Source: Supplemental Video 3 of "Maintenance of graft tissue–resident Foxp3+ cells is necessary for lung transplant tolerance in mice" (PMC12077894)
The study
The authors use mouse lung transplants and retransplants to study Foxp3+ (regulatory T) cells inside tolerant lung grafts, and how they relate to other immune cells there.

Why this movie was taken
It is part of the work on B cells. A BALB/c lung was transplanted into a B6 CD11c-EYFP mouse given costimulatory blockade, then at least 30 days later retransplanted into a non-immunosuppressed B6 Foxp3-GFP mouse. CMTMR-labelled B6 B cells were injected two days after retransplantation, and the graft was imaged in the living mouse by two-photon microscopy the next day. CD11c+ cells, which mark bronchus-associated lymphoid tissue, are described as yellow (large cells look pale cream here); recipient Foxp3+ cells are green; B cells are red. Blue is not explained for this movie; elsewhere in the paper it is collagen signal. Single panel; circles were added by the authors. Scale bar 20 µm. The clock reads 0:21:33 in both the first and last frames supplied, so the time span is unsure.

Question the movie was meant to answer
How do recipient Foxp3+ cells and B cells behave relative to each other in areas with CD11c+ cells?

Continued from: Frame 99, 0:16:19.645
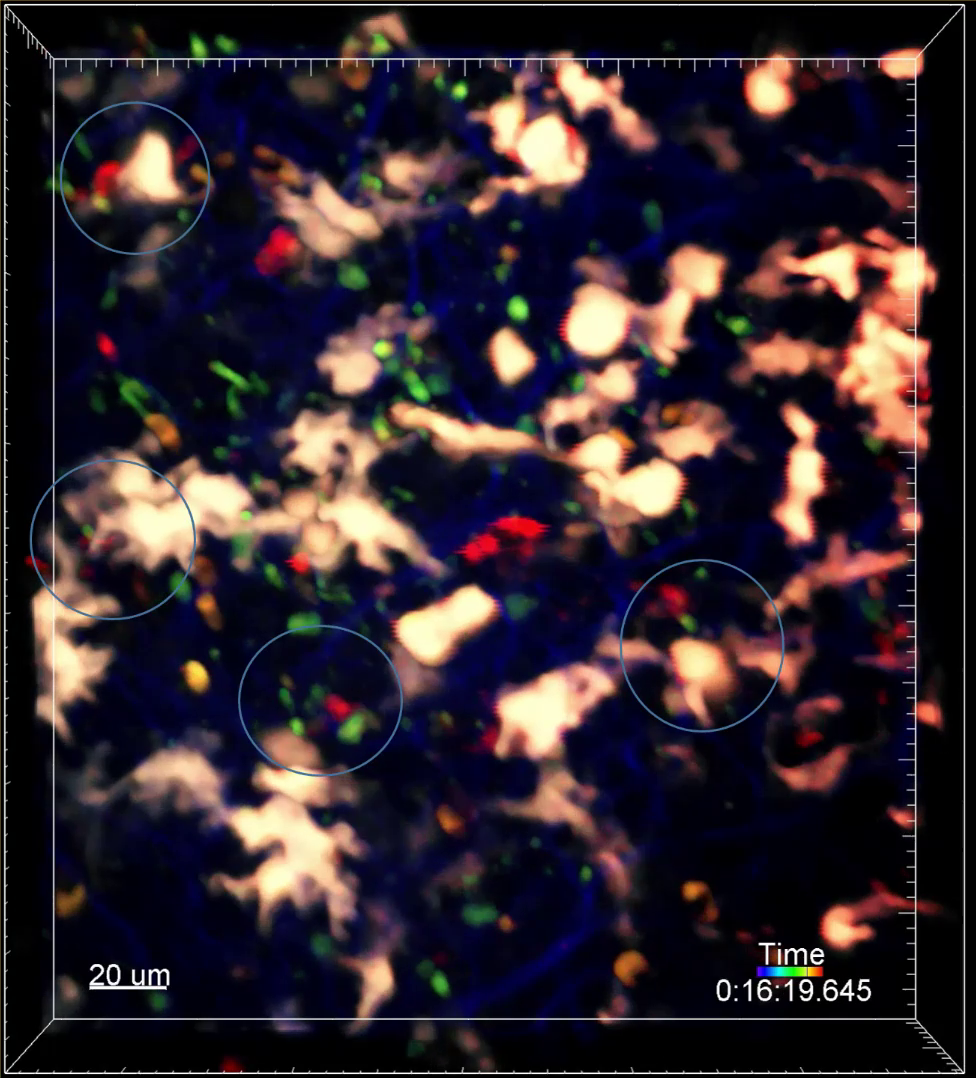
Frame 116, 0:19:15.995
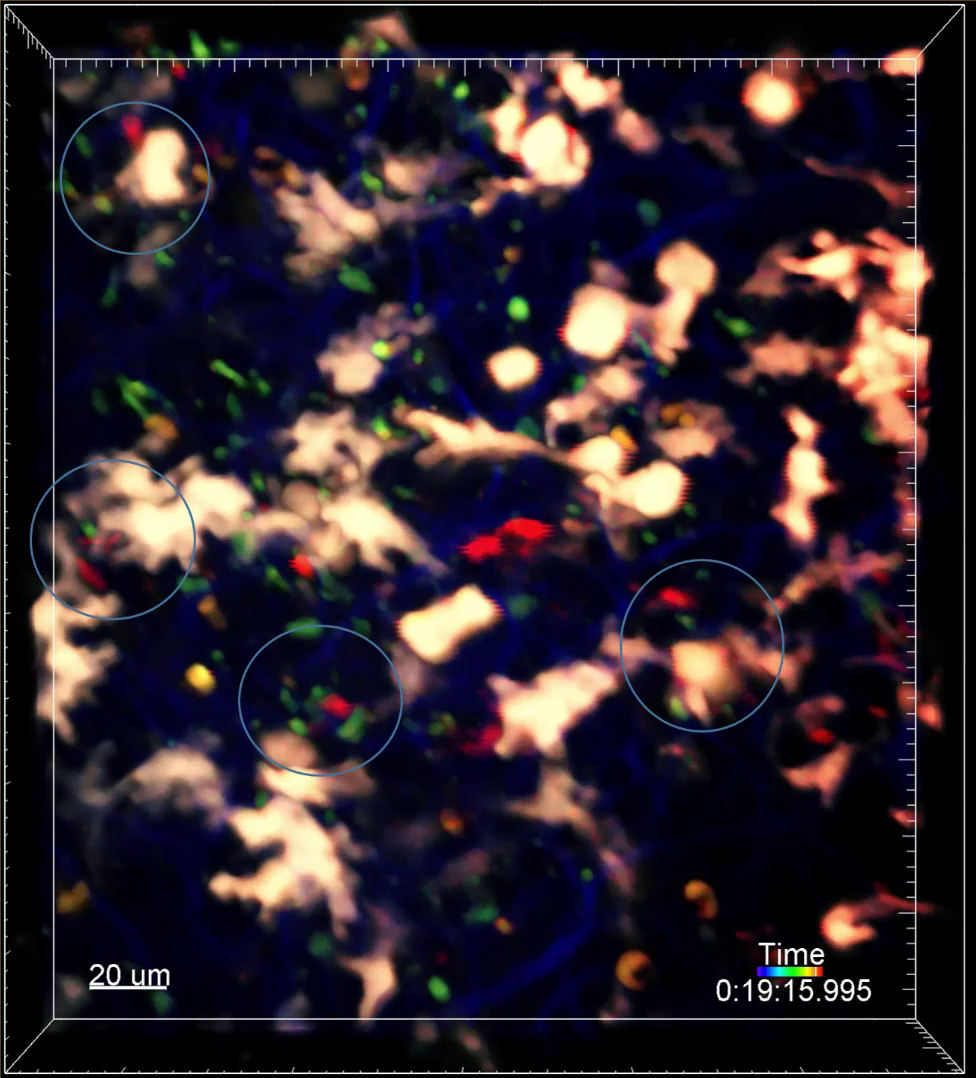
The three-cell cluster in the upper-left circle comes apart, so it was a temporary meeting rather than a stable unit. Its B cell leaves the Foxp3+ neighbour, which stays put, and crawls about 15 µm along the flank of the CD11c+ cell in three minutes, about 5 µm/min. That path suggests the B cell is using the CD11c+ surface as a track or sampling it.

The B cell outside this circle reaches its larger CD11c+ body, overlaps the edge by 17:37 and has no visible outline by 18:17. A faint CMTMR patch still drifts inward across the CD11c+ body until 18:36, while the spot it left goes dark, so the B cell probably slid behind or over that cell; engulfment is possible but not shown.

In the lower circle, the B cell stays almost against its larger Foxp3+ partner, now for about five minutes. In the middle-left circle, the CMTMR-positive body lodged in the CD11c+ hollow has faded, while another B cell becomes visible nearby, about 10 µm from a Foxp3+ cell. In the right-hand circle, the CD11c+ cell becomes more lobed and Foxp3+ signal brightens at its base. Shared niches therefore persist while individual partners change.

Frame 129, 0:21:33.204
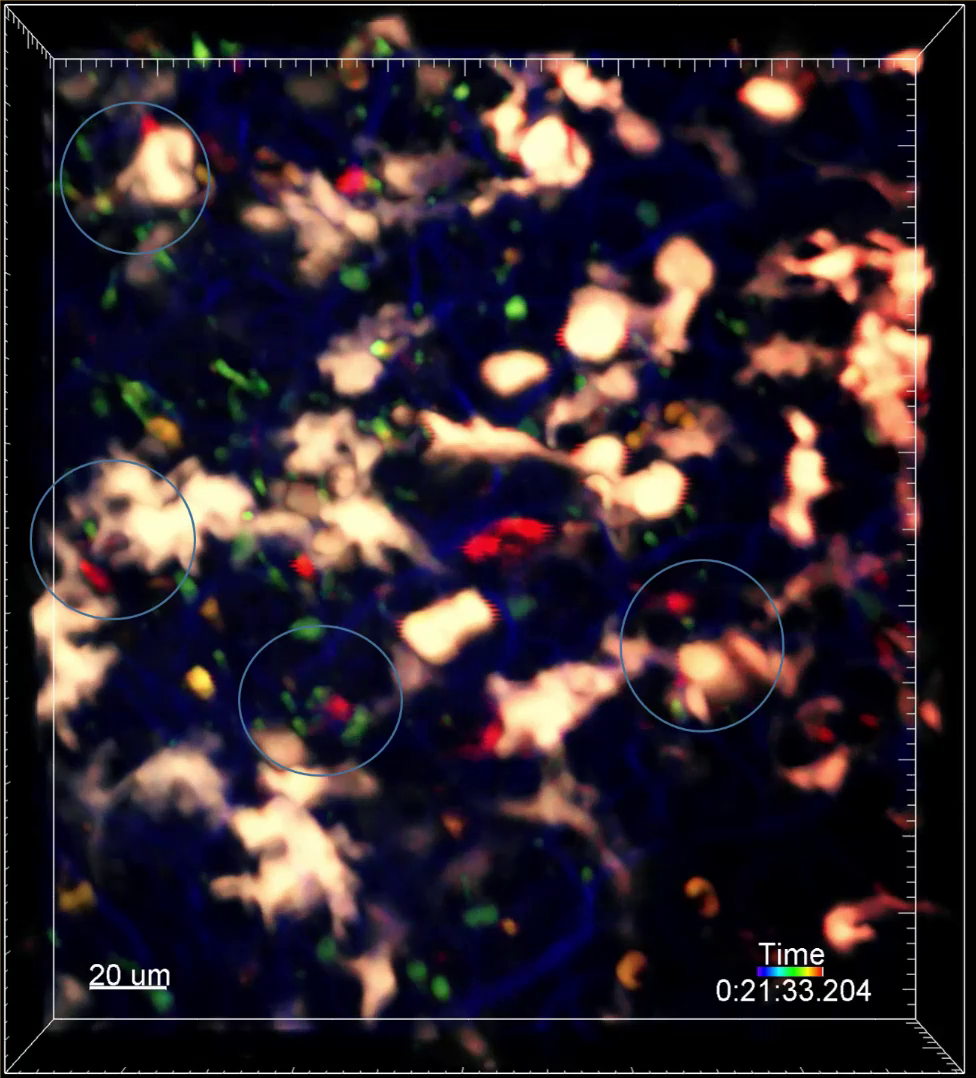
A new meeting forms as the recording ends: a B cell emerges at the edge of the upper branched CD11c+ cluster at 20:34, elongates by 21:13 and rounds up against a stationary Foxp3+ cell by 21:33. It may be the B cell whose last CMTMR trace was crossing this cluster at 18:36, about 11 µm away; that distance in two minutes needs only ordinary crawling, roughly 6 µm/min, though a cell from another depth is also possible. If it is the same cell, one B cell met two Foxp3+ cells with a CD11c+ cell between. The Foxp3+ cell was already in place, so here the B cell comes to it, beside a possible antigen-presenting cell.

In the upper-left circle, the B cell creeps another 4 µm onto the top of the CD11c+ cell, supporting sustained surface sampling after it left its Foxp3+ partner. The lower-circle pair remains nearly abutting, now for about seven minutes. The middle-left B cell stays roughly 12 µm from its Foxp3+ neighbour, proximity without contact. In the right-hand circle the B cell holds its place while its Foxp3+ neighbour fades, so that pairing can no longer be judged.

Across the recording, Foxp3+ cells and B cells thus share CD11c+ areas through both brief and lasting associations. This makes local regulation plausible, but the movie does not show suppression.

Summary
The tolerant graft holds a network of CD11c+ cells from its first host, and recipient Foxp3+ cells and transferred B cells share it. Such tissue can bring lymphocytes together beside antigen-presenting cells. From 0:00 many CD11c+ bodies stay anchored while changing outline. B cells both linger and crawl, one at about 10 µm/min before 2:36. At about 10:07–10:46, a Foxp3+ cell overlaps a B cell, lies beside it and is gone by 11:06.

Other associations last longer. In the lower left-central circle, a B cell stays near Foxp3+ cells throughout. It overlaps a small stationary Foxp3+ body from about 7:50 to 12:24, then slides toward a larger one and remains almost against it from about 14:20 to 21:33. In the upper-left circle, a B cell remains near a Foxp3+ neighbour for over ten minutes, lies between it and a CD11c+ cell at 16:19, then moves along the CD11c+ surface. In the middle-left circle, a CMTMR-positive body sits in a hollow of a CD11c+ cell near a Foxp3+ cell from 0:00 until it fades late. At 21:33 another B cell settles beside a Foxp3+ cell. Chemokines and adhesion probably organise these meetings, but neither was imaged.

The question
Partly. Foxp3+ cells and B cells occupy the same CD11c+ areas, and some approach, stay close and separate. The lower left-central circle shows this best: cells are near each other at 2:36, overlapping at 11:25, then the B cell nearly abuts another Foxp3+ cell at 16:19 and 21:33. The upper-left circle shows B-cell and Foxp3+ cell association at 11:25 and 16:19, and separation by 21:33. In the right-hand circle, a B cell that had crawled in from outside by 8:48 borders a Foxp3+ cell from 14:22 to 16:19.

Not every B cell pairs: the upper B cell turned away from one Foxp3+ cell. Projection and depth shifts leave membrane contact unproven, circles were chosen by the authors, and there is no comparison with chance encounters. Suppression is not shown. In earlier work, depleting Foxp3+ cells from tolerant lung grafts at retransplantation led to donor-specific antibody and rejection that needed recipient B cells (PMC11835794), so local control of B cells is plausible.

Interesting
1. The upper-left B cell leaves its Foxp3+ neighbour and moves along a CD11c+ cell (16:19–21:33). Another B cell crawls to a CD11c+ cluster, is lost against it by 18:36, and one emerges from the other side at 20:34 beside a Foxp3+ cell. They may be acquiring antigen or simply using a path. The first movement is fairly certain; the second being one cell, and sampling, are not. Tracking antigen-specific and nonspecific B cells in 3D, with labelled antigen, would help separate these.

2. Ring- or crescent-shaped bodies with an orange-like mixed signal persist among the CD11c+ cells (2:36, 21:33). They could be autofluorescent macrophages, cells carrying ingested dye, or CD11c-expressing B cells; I am unsure which. Spectral imaging without CMTMR transfer, then CD19 and macrophage staining, would distinguish them.

3. Many Foxp3-GFP signals are only a few micrometres across, smaller than a whole lymphocyte, and their number falls gradually to about half between 0:00 and 21:33. They could be cell portions at the edge of the imaged volume, processes, fragments or autofluorescence. Stationary Foxp3+ bodies fade in place, and the probable collagen signal and CD11c+ area also shrink by about a fifth to a quarter, so drift, lost signal or bleaching probably explains much of it rather than cells leaving. The decline is fairly certain, the cause is not. GFP-negative recipients, a stable membrane label and drift-corrected volumes would test this.

